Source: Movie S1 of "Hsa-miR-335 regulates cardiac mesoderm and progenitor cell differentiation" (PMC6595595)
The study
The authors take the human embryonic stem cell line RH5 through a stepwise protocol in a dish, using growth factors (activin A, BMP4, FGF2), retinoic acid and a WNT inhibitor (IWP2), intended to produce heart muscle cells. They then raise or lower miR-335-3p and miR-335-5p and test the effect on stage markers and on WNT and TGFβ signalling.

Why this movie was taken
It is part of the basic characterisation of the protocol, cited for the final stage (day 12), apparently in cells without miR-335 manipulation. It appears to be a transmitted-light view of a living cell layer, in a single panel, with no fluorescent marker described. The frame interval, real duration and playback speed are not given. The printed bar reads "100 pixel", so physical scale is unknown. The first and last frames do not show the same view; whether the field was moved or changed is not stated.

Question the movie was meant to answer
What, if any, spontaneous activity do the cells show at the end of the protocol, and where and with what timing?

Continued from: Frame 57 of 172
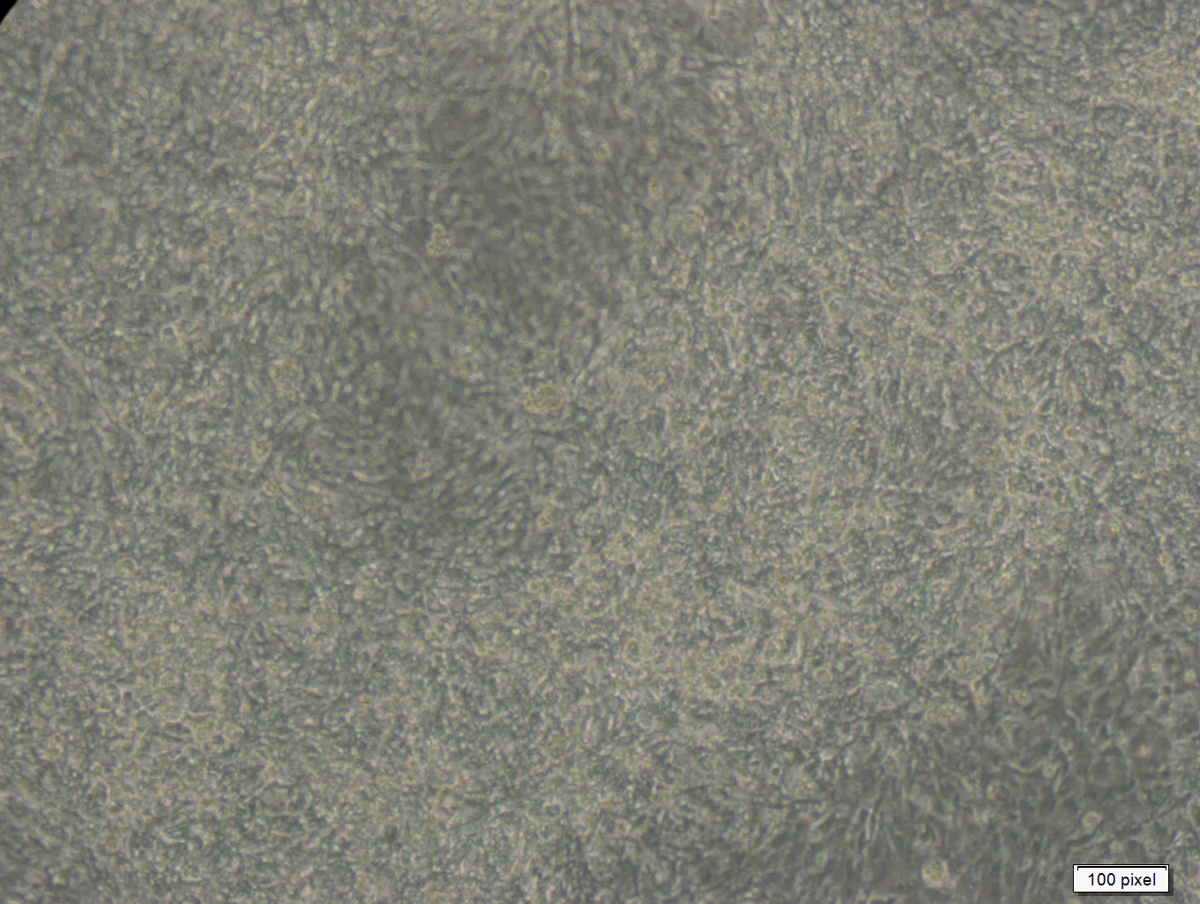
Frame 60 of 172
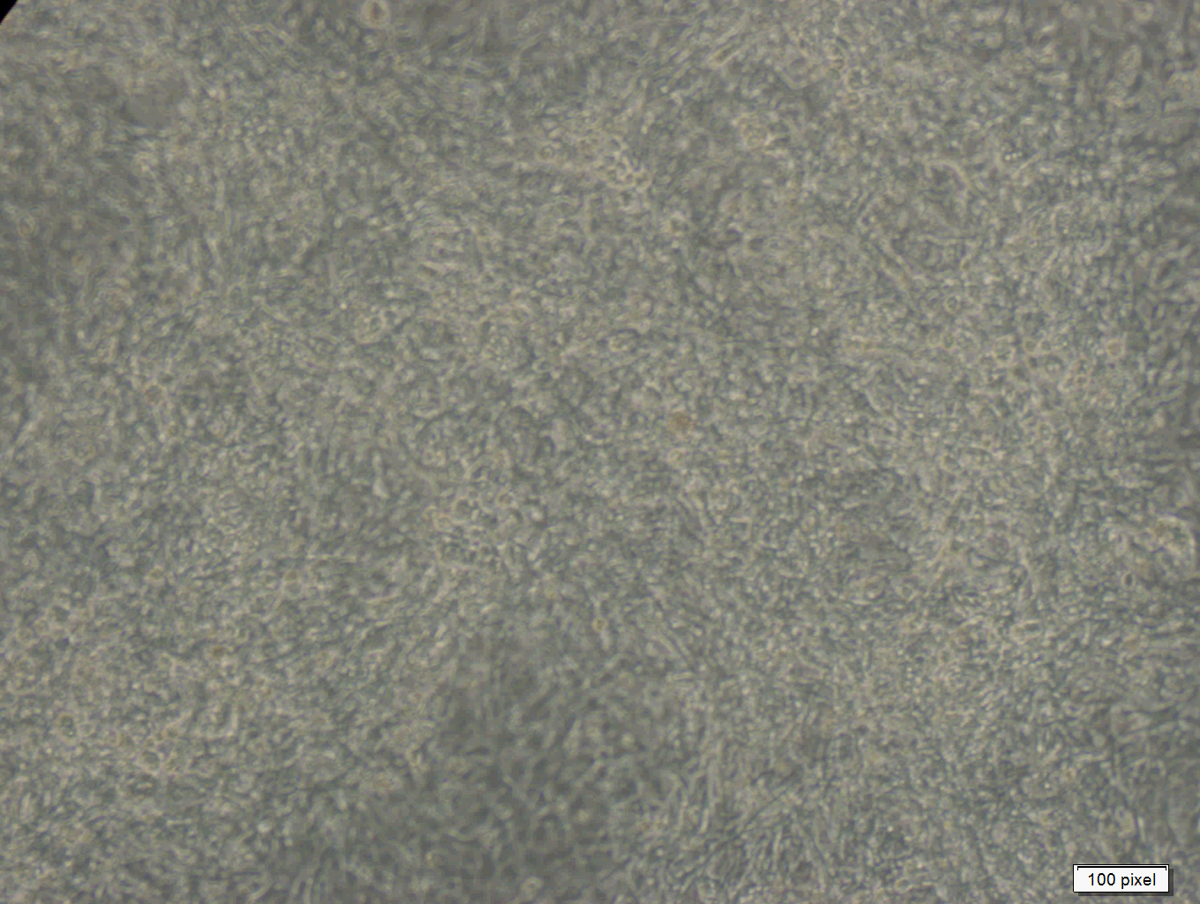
No contraction can be read here. The field has been carried on again, with the thinner region, its bordering elongated cells and the compact refractile cluster (until it left view) sweeping the same way. The smearing is motion blur, which would hide any small movement, including the end of the recoil seen at frame 57, so this interval counts neither for nor against contraction.

The newly exposed tissue is mostly a broad, unbroken dense sheet, with streams of elongated cells beside the thinner region and another rounded, refractile cluster at its far side. Continuity on this scale could let excitation spread far if the cells are cardiomyocytes joined by connexin gap junctions. Non-muscle cells in between could weaken or block conduction, leaving separate patches each with its own pacemaker. Packing alone cannot tell which applies. If the sheet is one with the tissue beating so far, it should contract on the same 12-frame schedule, next near frame 65 or 66.

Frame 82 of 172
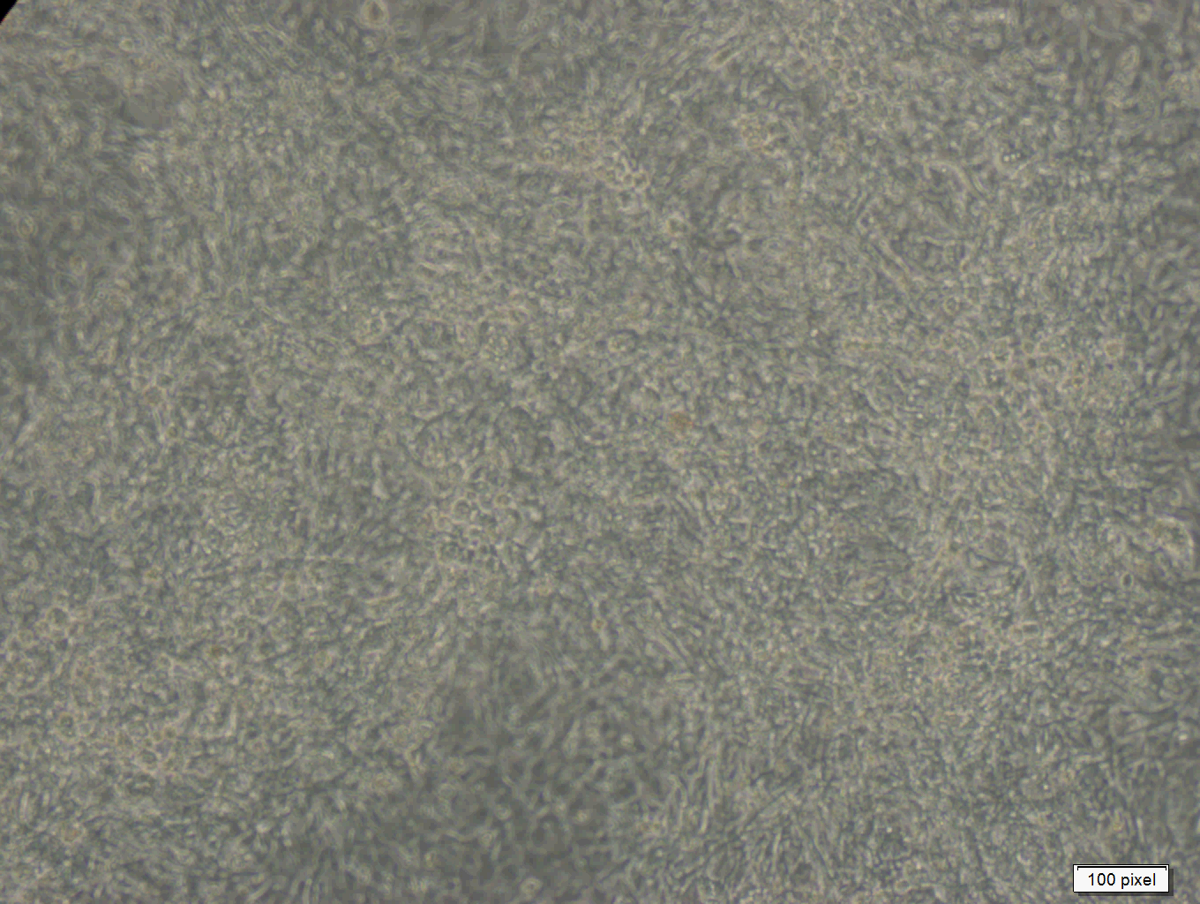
The broad dense sheet beats twice now that the view stays in place. It starts inward at frame 65, peaks at frame 67 and is at rest by frames 73–75; it contracts again at frames 77–79, and at the current frame is about halfway through its recoil. Cells over almost half of the visible layer shift clearly, the most mobile by about a thirtieth of the printed bar's length. The thinner region and the island around the small pigmented spot scarcely move, which rules out a shift of the field.

The two beats start about 12 frames apart. The first comes 24 frames after the last one seen in the opening view, which is two cycles, so the rhythm probably ran on unbroken while the field was moved. In both beats one border of the sheet starts roughly a frame before the tissue on the opposite side, beyond the thinner region. That gradient fits excitation spreading through coupled cardiomyocytes from somewhere beyond the early border, though mechanical lag could contribute. In cultured human stem-cell-derived heart sheets, pacemaking cells can likewise lie outside the recorded field [PMC5339708]. The still islands may hold fewer cardiomyocytes or sit where opposing pulls cancel.

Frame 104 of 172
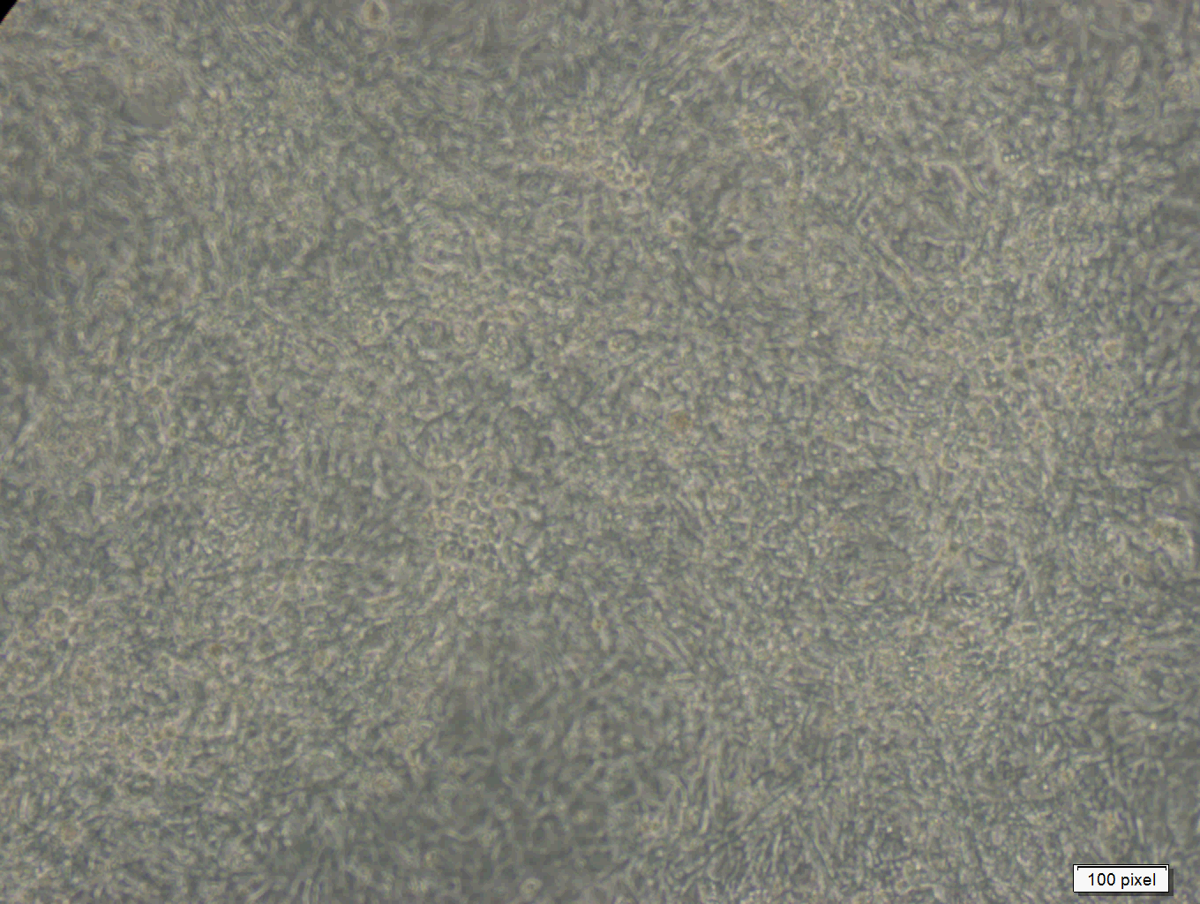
The sheet finishes one recoil, rests, beats again and is caught at the peak of the next beat. It is nearly at rest at frames 86–89, snaps inward at frames 90–92 and is still strongly shortened at frame 93. It rests at frames 99–101, then contracts from frame 102–103 to the current frame. Cells converge on the same centres by the same amount as before, while the thinner region and the pigmented spot barely move. The rounded cell outlines that sharpen at frames 93 and 104 change while the tissue is shortened, so contraction may be lifting or tilting cells through the focal plane.

Four beats in this sheet begin 12 to 13 frames apart. Such a constant interval, with the same pattern and strength each time, suggests that one dominant pacemaker drives the coupled tissue; rival pacemakers would be expected to vary the pattern. The same border leads again and the tissue beyond the thinner region follows about a frame later, which strengthens the case for excitation entering from the leading side.

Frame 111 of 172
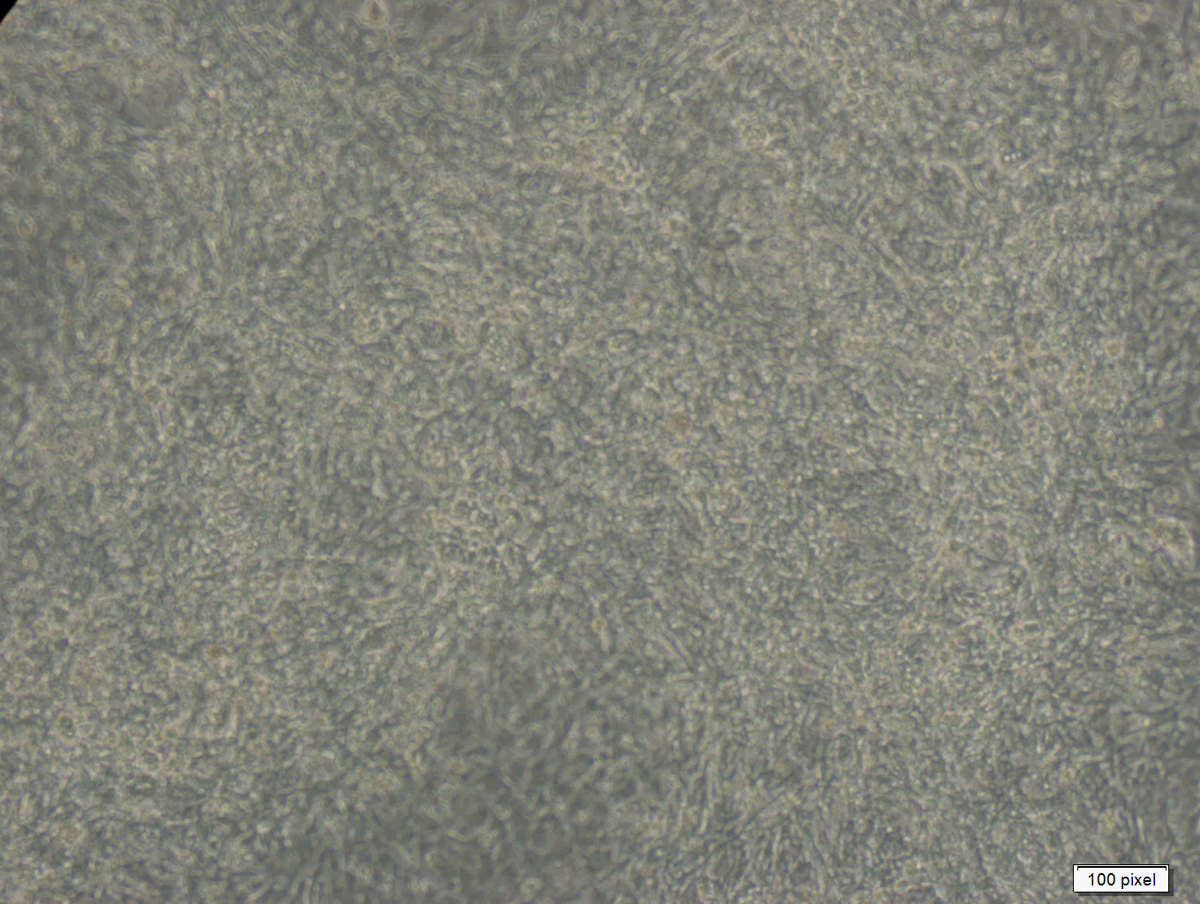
The sheet is relaxing from the beat that peaked at frame 104. Its cells stay almost fully drawn in at frame 105, are a little under halfway from rest by frame 108 and lie close to their resting places at the current frame. The fall is the mirror of each earlier beat: shortening took one or two frames, return takes about seven. The thinner region holds still throughout.

In cardiomyocytes such slow relaxation would follow calcium uptake into the sarcoplasmic reticulum and cross-bridge detachment, with stretched neighbours and matrix helping the return. Immature cardiomyocytes generally have less developed sarcoplasmic reticulum, so slow calcium clearance may contribute, but no calcium is imaged here and without a frame interval the recoil cannot be compared with other muscle. The softening of rounded cell borders near the thinner region fits cells settling back through the focal plane as tension falls, though video compression may add to it. The next contraction would be due near frame 115.

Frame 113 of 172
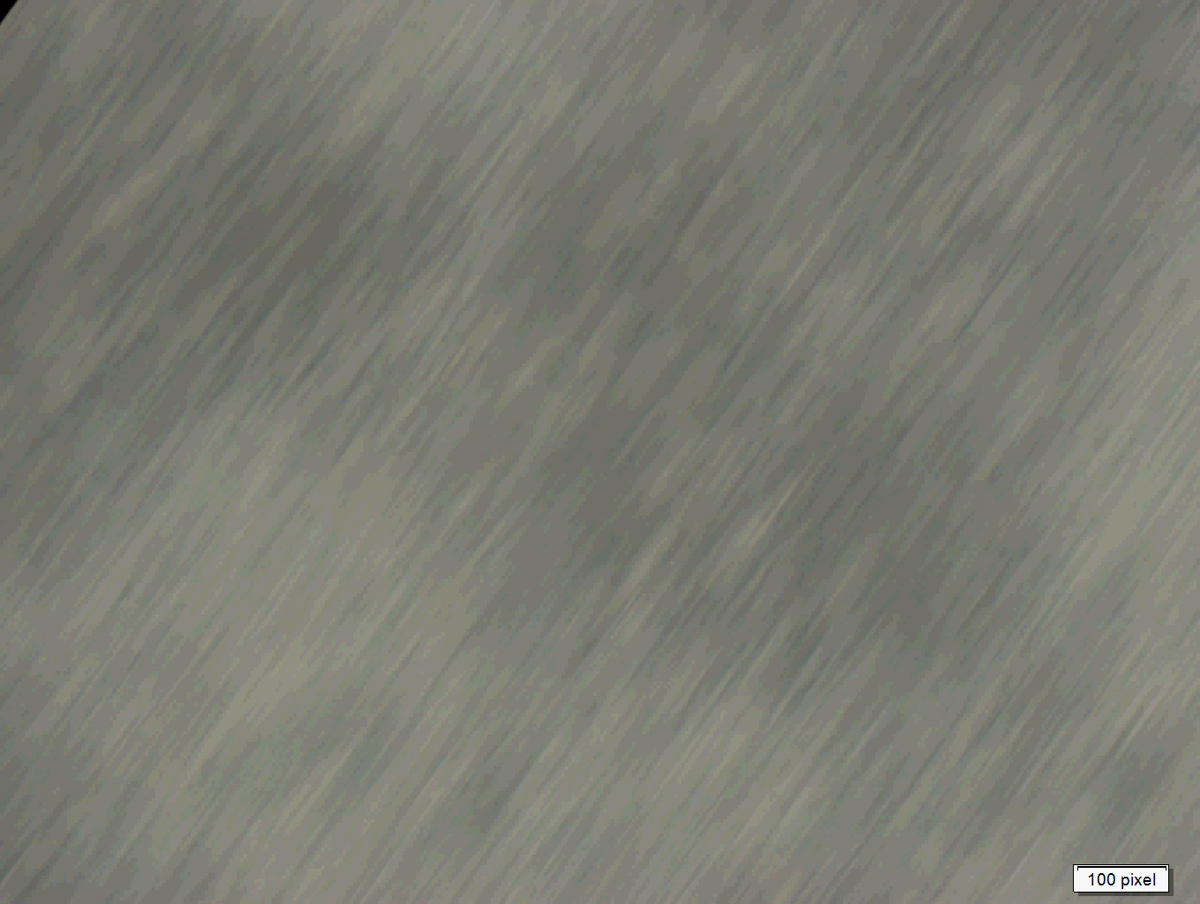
The cell layer shows no readable contraction or rearrangement here, because the field is being moved again: the whole sheet streaks one way at frame 112 and faster along a diagonal by the current frame, whereas a beat would draw neighbours together and release them. The blur hides individual cells, so the beat due near frame 115 cannot be followed in this tissue.

The dense sheet leaves view after four clear beats in about 50 frames. Together with the opening view, this shows rhythmic contraction running across a broad stretch of connected dense tissue, on one schedule of about 12 frames, with the thinner regions mostly quiet. The simplest reading is a large sheet of coupled cardiomyocytes following one pacemaker, interrupted by islands with little muscle. Whether tissue farther away shares the same beat is the question the next view can address.

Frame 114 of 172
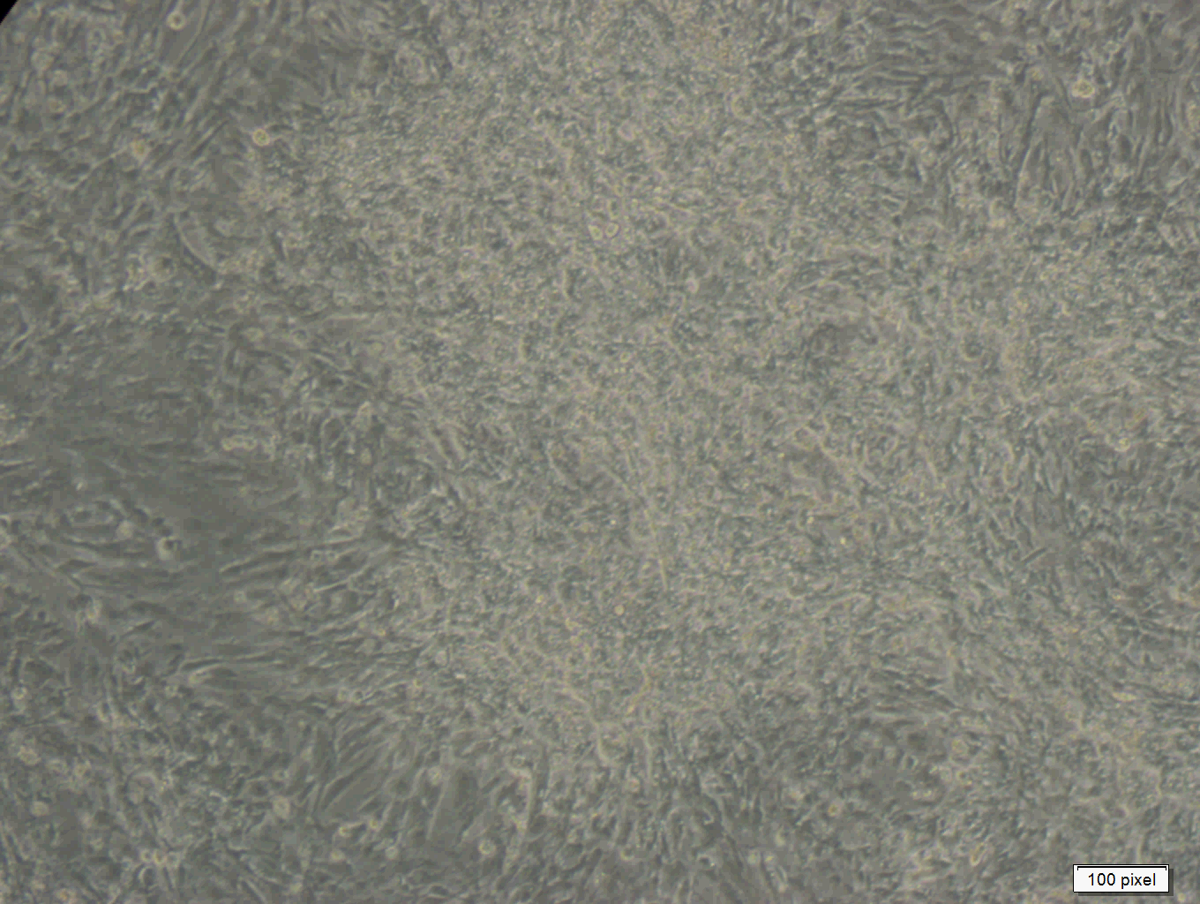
The layer comes back into focus in a different area, so this step reveals tissue architecture rather than a response, and no beat can be read against the blurred frame before it. Here small, tightly packed cells form a broad, finely textured central sheet, probably several cells deep. Around its margins the layer thins into regions of spread, elongated cells, and on one side these cells run roughly parallel into the sheet's edge.

Such alignment commonly develops where a dense tissue pulls on its surroundings, since stress fibres and matrix orient along tension, though crowding or outgrowth could produce it too. The aligned cells may be stromal cells or cardiomyocytes; shape does not decide. If coupled cardiomyocytes fill the sheet, each contraction should draw its cells toward one another and perhaps tug the marginal cells. Firmly attached margins might hardly move, so the sheet's own cells are the better test, provided the view now stays still for longer than the 12-frame cycle of the earlier tissue.

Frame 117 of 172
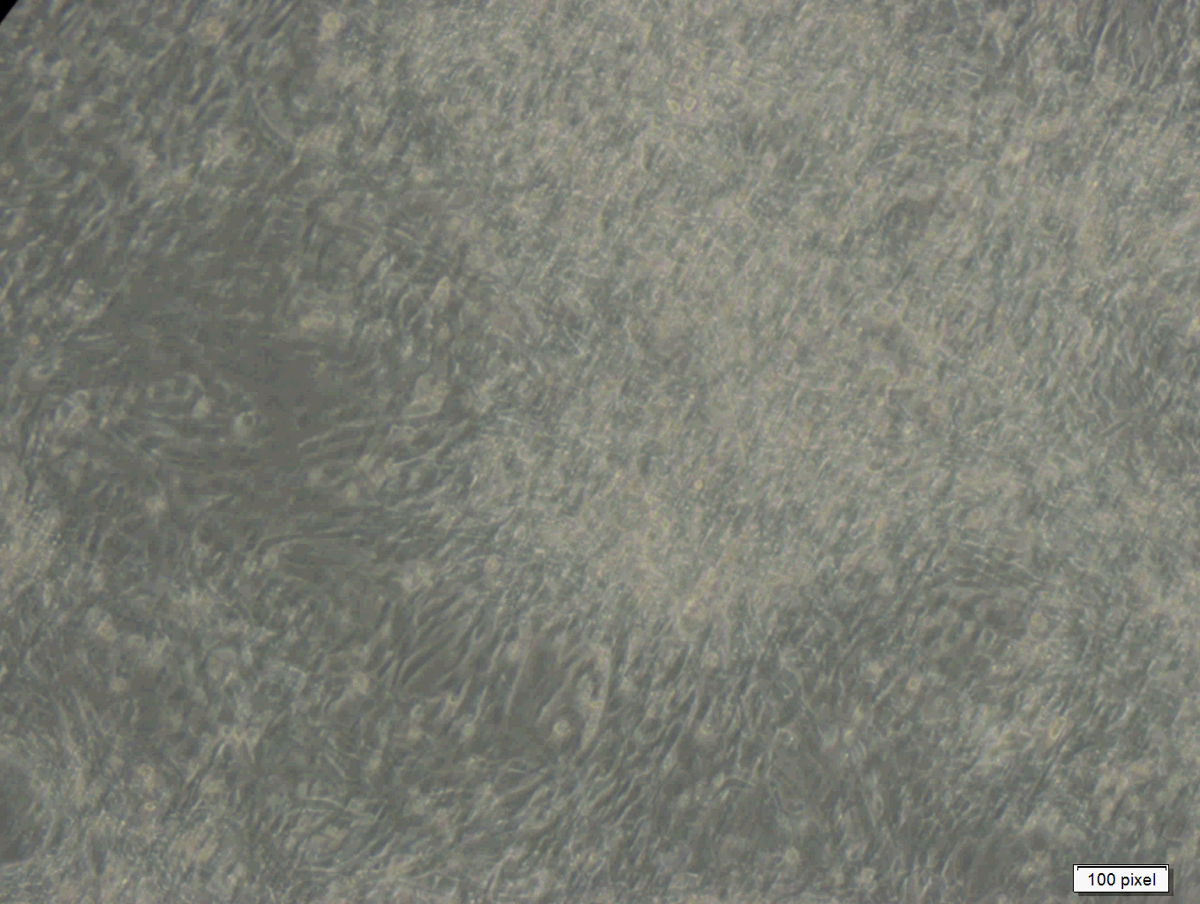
The sheet and its margin are carried along together here, with no contraction that can be read. Round cells beside the thin region and below the sheet shift by nearly the same amount and keep their spacing, whereas a beat would pull the marginal cells toward the sheet and release them. The field is therefore still being moved, and blur at frame 115 and again now could hide a small twitch, so the still view needed for the test has not come.

More of the margin is now visible. Elongated cells beside the sheet run roughly sideways into it, while those below point up toward it, so their orientation turns with its border like a fan. That fits a dense tissue pulling on its surroundings through actomyosin and aligned matrix, although cells spreading outward from the sheet would look the same. Steady tension of this kind needs no heart muscle, since stromal cells can generate it, so the pattern does not show that the sheet beats.

